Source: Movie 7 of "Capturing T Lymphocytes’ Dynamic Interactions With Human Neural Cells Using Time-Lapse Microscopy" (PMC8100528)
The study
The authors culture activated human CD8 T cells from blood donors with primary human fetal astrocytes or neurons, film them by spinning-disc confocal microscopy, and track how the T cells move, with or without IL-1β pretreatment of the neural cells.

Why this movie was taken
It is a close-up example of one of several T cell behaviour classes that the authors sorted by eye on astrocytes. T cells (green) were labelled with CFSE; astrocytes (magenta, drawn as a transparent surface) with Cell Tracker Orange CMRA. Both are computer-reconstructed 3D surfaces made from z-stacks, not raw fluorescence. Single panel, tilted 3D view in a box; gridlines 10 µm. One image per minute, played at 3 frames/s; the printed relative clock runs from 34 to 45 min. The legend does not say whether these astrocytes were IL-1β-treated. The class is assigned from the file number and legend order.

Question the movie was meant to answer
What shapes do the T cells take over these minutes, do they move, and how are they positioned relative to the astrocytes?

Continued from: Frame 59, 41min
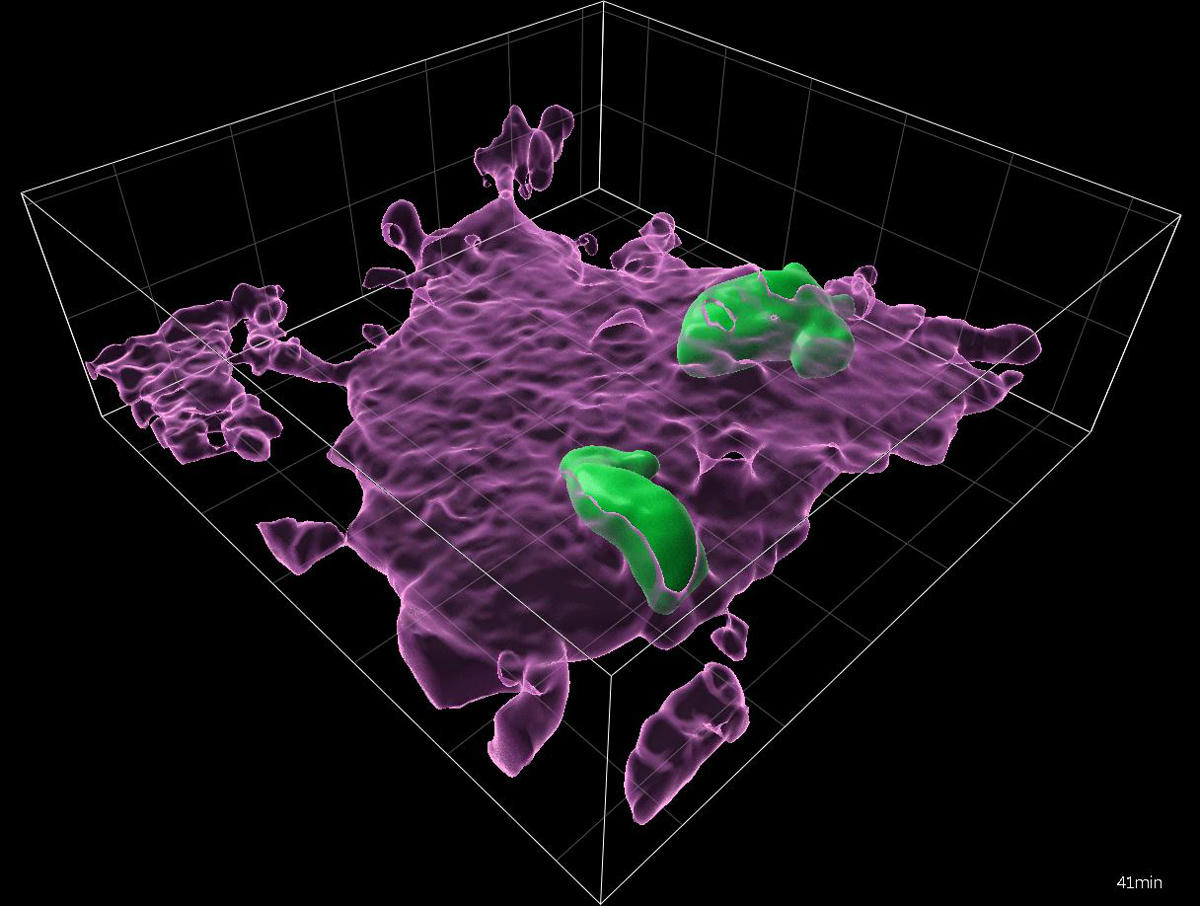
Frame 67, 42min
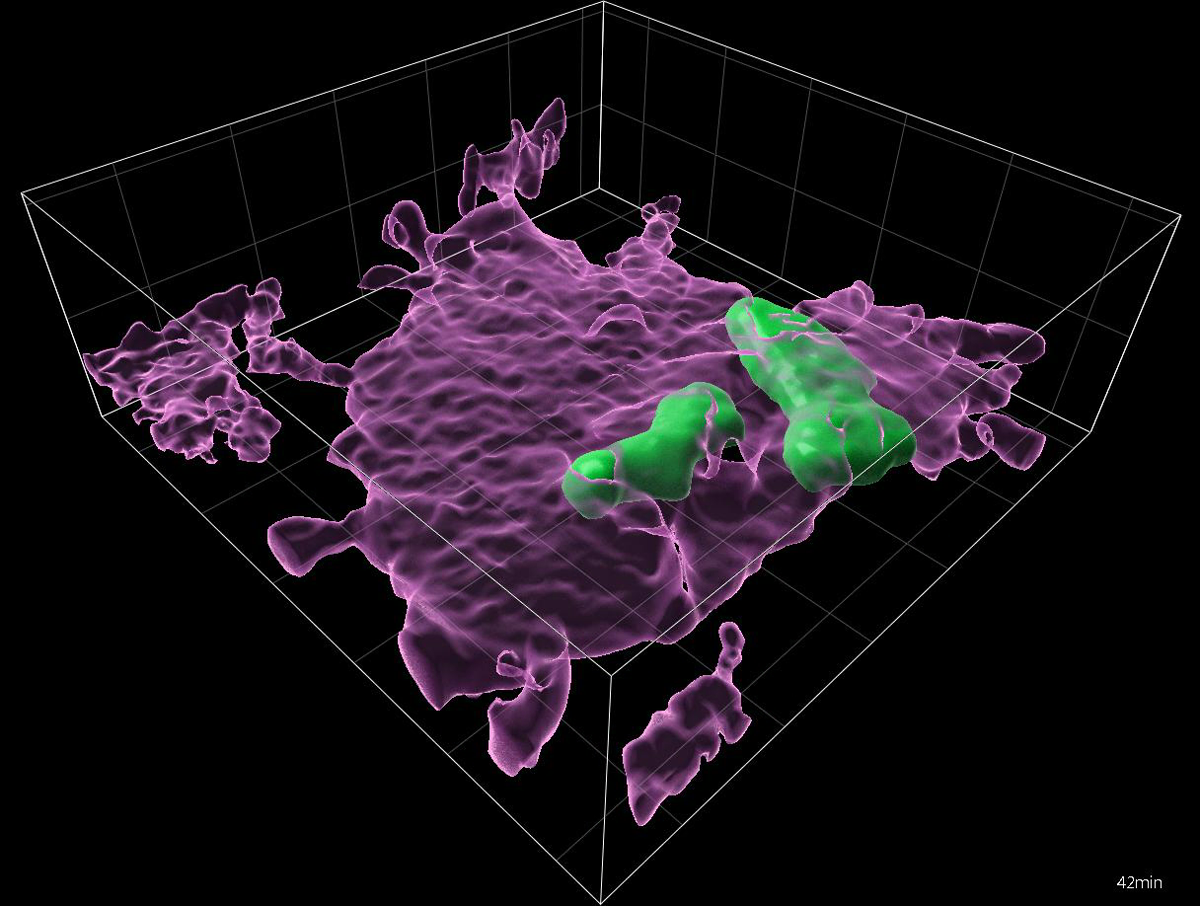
The near T cell has completed the reversal suggested a minute ago: its inner arm has become the leading end. The body now stretches to the persistent hole, while the tapered tip has been pulled out of its groove near the margin. Renewed actin assembly at the arm, with myosin II retracting the old tip, probably drives this. A narrow slit remains where the tip lay, supporting the idea that astrocyte membrane parts around a T cell and closes behind it. The cell has also lost most of its exposed upper face: a thin membrane veil now lies over most of its body, a thicker strap crosses its leading end, and only a small lobe at the end away from the hole is clearly bare. It has therefore probably slid beneath the sheet as it turned.

The far T cell has straightened from an arch into a body about 25 µm long and pushed a bulky, several-lobed end about 10 µm toward the near margin. Most of it is veiled, as before, but small areas are bare at both ends, where it reaches the far side of the sheet and the near margin. It probably spans the astrocyte from below rather than emerging on one side. Two touching cells remain possible. The astrocyte's overall outline holds.

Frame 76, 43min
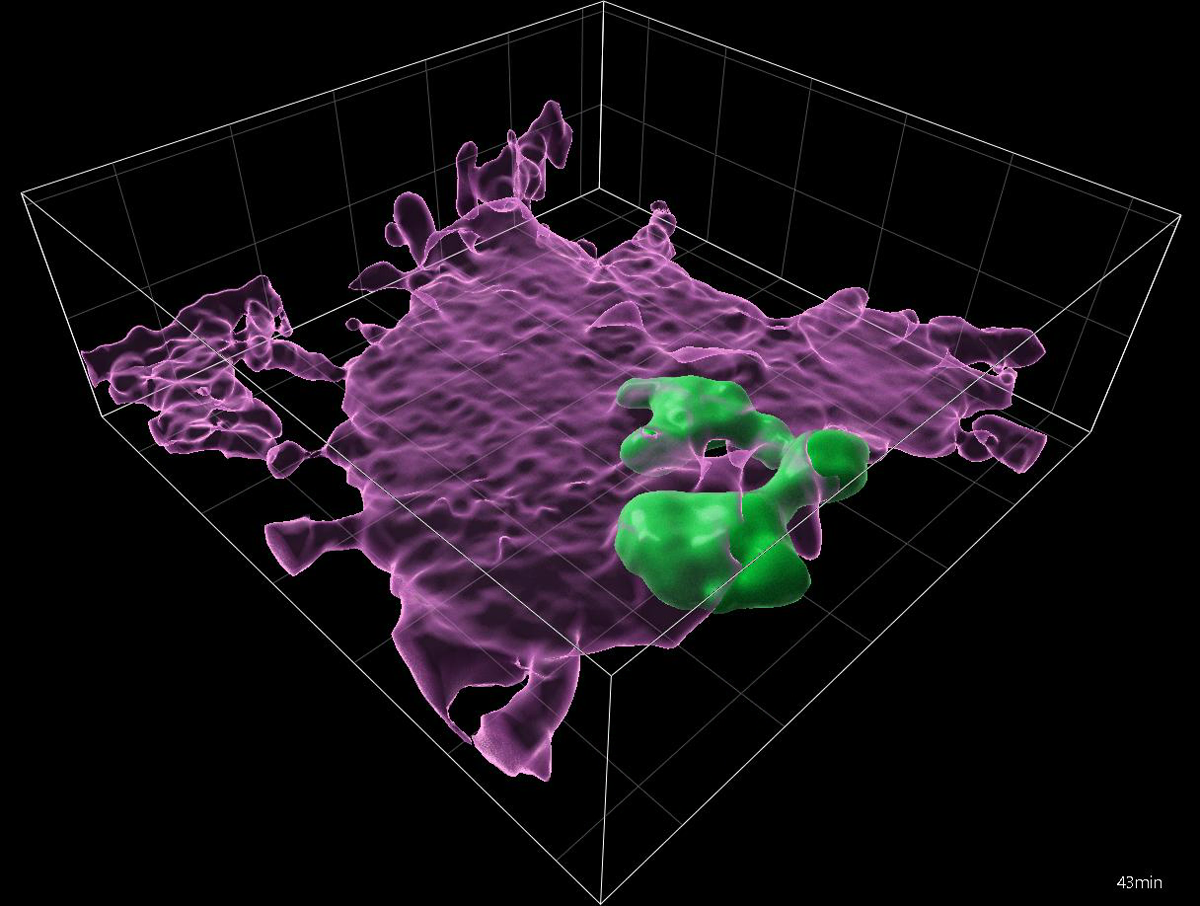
The far T cell has probably pushed its bulky end 15–20 µm along the near margin in a minute, partly emerging from the astrocyte. It is now hourglass-shaped: a bulky body is joined by a narrow, membrane-veiled neck to a bare knob near its former lobed end. The part of the bulky body that overhangs the margin is bare, but its larger, inner part is still veiled, so the cell straddles the edge of the sheet. The shape fits passage through a tight space, with myosin II probably driving contents through the neck and the knob trailing. Continuous sheet covers its old route, as expected if the cell passed beneath it.

The near T cell has probably carried on inward and curled around the persistent hole, sending out two blunt prongs; it remains mostly veiled, in keeping with its slide beneath the sheet. The two T cells touch, or nearly so, beside the hole, and swapped identities remain possible. The slit near the margin is no longer visible, with the bulky T cell body now over that area. An outlying astrocyte fragment has disappeared, through retraction or signal loss.

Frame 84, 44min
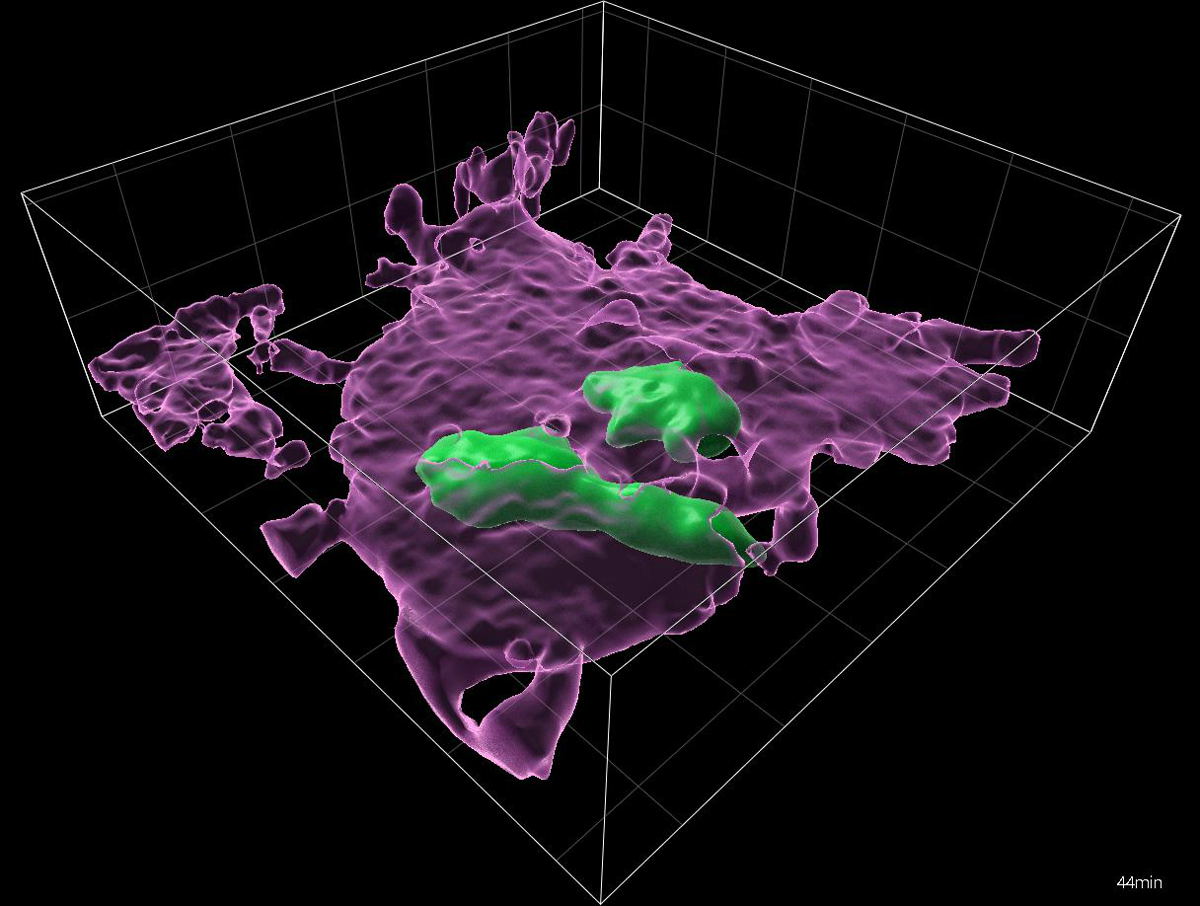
The marginal T cell has probably swung back into astrocyte territory, so its emergence at the margin was partial and brief. Its bulky end appears to have advanced about 15 µm inward, stretching the body into a rod more than 25 µm long, while the far knob and narrow neck have been drawn in. Actin-driven extension with myosin II retracting the other end fits this, so my reading of the knob as a trailing end still holds. Astrocyte membrane covers most of the rod, but a ragged edge leaves the upper face of its leading half bare, and the tapered tip pokes out at the margin. The cell probably lies in a furrow or parted fold, largely beneath the sheet.

The neighbour has pulled in its prongs and curled arm, becoming a compact, lobed body beside the persistent hole, where one part shows through. The two T cells have separated, so any contact was brief, though swapped identities remain possible. The astrocyte again bends locally without being displaced.

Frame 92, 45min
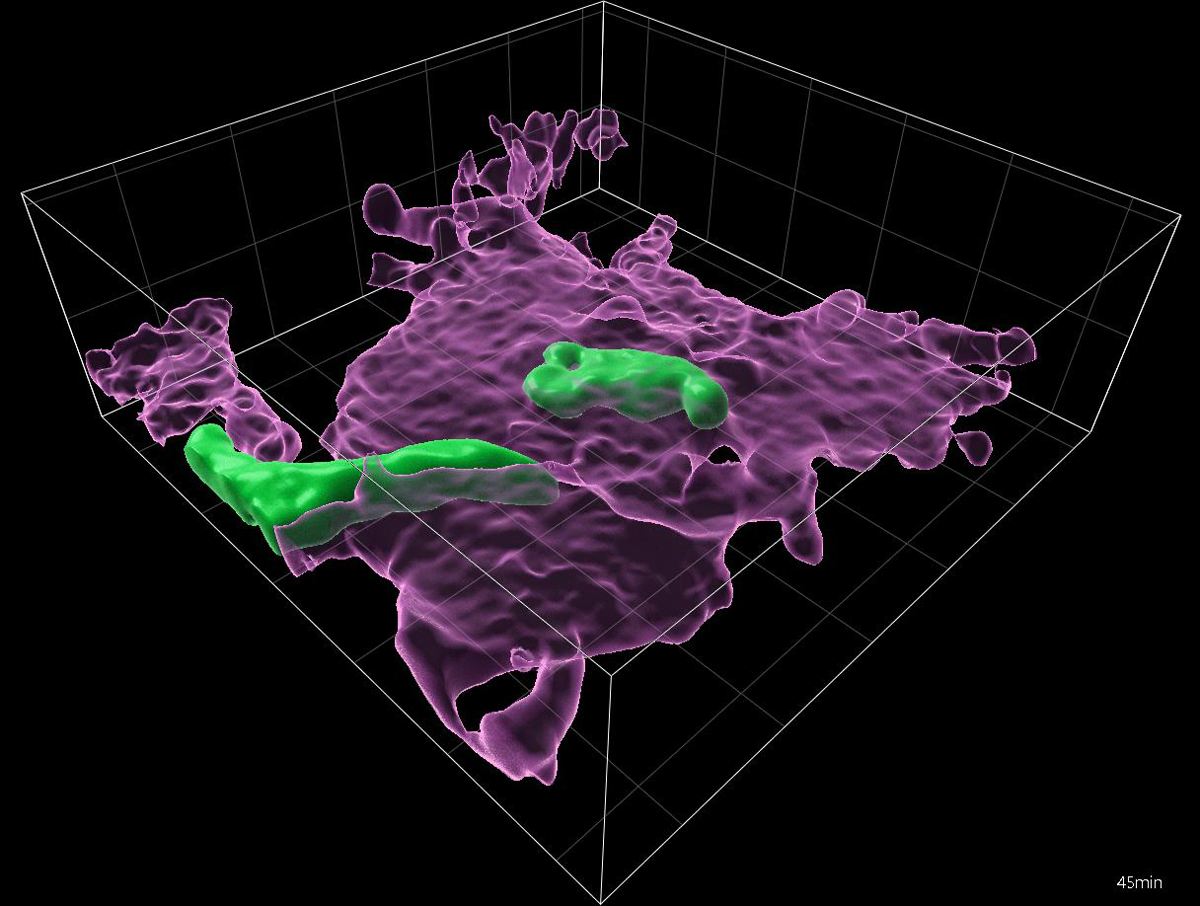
The long T cell is leaving the astrocyte quickly by the end that led a minute ago, so its polarity has held. Its front has probably advanced almost 20 µm, carrying it beyond the sheet's edge, and its tapered rear has been drawn about 15 µm inward from the opposite margin, as actin-driven extension and myosin II retraction would produce. The front broadens between an outlying astrocyte fragment and a process of the sheet, perhaps gripping them, but it reaches the volume boundary and is probably cut off there. Astrocyte membrane lines the near flank and veils the rear while the upper face is bare, and a seam trails along the vacated path. Both support a furrow that closes behind the cell.

The neighbour has stretched from a compact body to about 17 µm and moved off the persistent hole, which is now empty. Two lobes curl around a small gap at one end. A thin veil covers its top as well as its flanks, so it probably still lies beneath the sheet. The astrocyte's main sheet holds, although the thin process that reached toward the fragment has disappeared.

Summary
Activated T cells crawl by amoeboid movement: actin pushes out lobes, myosin II probably pulls the body and rear along, and integrins may grip the astrocyte. These machineries are known from other work and were not imaged here.

At 34 min there were two lobed T cells, one bare at the margin and one veiled by the sheet. The bare cell compacted, lengthened and was gone by 39 min. A large T cell mass appeared at the near edge at 35 min and stretched inward at 36–38 min, mostly veiled. From 39 min two T cell bodies kept bending, branching and contracting. One reversed direction at 40–42 min and slid under a thin veil as it turned. At 43 min a body was hourglass-shaped, partly out over the margin, as if squeezing through a gap, and at 45 min a long cell was leaving past the sheet's edge. The astrocyte sheet yielded locally but largely held its outline. Identities across one-minute steps are often uncertain.

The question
The T cells are mostly elongated and irregular: arched, three-armed, forked, hourglass and rod-like, reaching about 30 µm, with brief compact phases. They move, often by 10–20 µm between frames, with turns and pauses, if the identities are right. Activated human T cells on ICAM-1 average about 5 µm/min but show stop-and-go bursts above 40 µm/min (PMC3428288), so these steps are fast but possible. Most lie closely against the astrocyte, veiled beneath it or partly embedded; one has a bare upper face framed by membrane at 39–41 min, and another at 44–45 min. The first marginal cell was instead largely outside or above the sheet (34–38 min).

The authors' legend lists this movie as the scanning class, which the same group later described as flattened cells that explore and crawl rapidly (PMC10513376). The behaviour fits: in the companion movies, dancing T cells stand bare above the astrocyte on a narrow foot, a poking cell stays half sunk in one place, and round cells barely move.

The movie answers shape and movement clearly, but position only partly. Smoothed surfaces and limited depth resolution cannot firmly separate passage beneath the astrocyte from lying in a groove. It also cannot show whether IL-1β matters.

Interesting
1. One T cell probably reversed polarity within two minutes: a fork at the near margin (40 min) was withdrawn, and the opposite end led by 42 min. This could be a response to confinement or a search strategy. Confidence is moderate. Test it with an F-actin reporter, faster imaging and myosin II inhibition.

2. Slits or seams appeared along the paths T cells had just left (38–39, 42 and 45 min), and the earlier ones closed; the 38 min slit lies where a T cell's bare knob sat a minute before. The astrocyte may part elastically and reseal, or T cells may follow boundaries between astrocytes. Confidence is moderate for the link to T cell paths and low for the mechanism, since reconstruction could draw seams. Test it with an astrocyte membrane label, junction staining and electron microscopy.

3. A single astrocyte process at the far margin sprouted a lobed cluster by 39 min and was branched by 45 min. It lay about 15 µm from where the marginal T cell had been. A near-corner fragment vanished by 43 min. This could be a contact response or ordinary edge remodelling; astrocyte edges also change from minute to minute in the companion movies. Confidence is moderate for the change and low for a T cell cause. Test it against astrocytes filmed without T cells, with a viability dye.

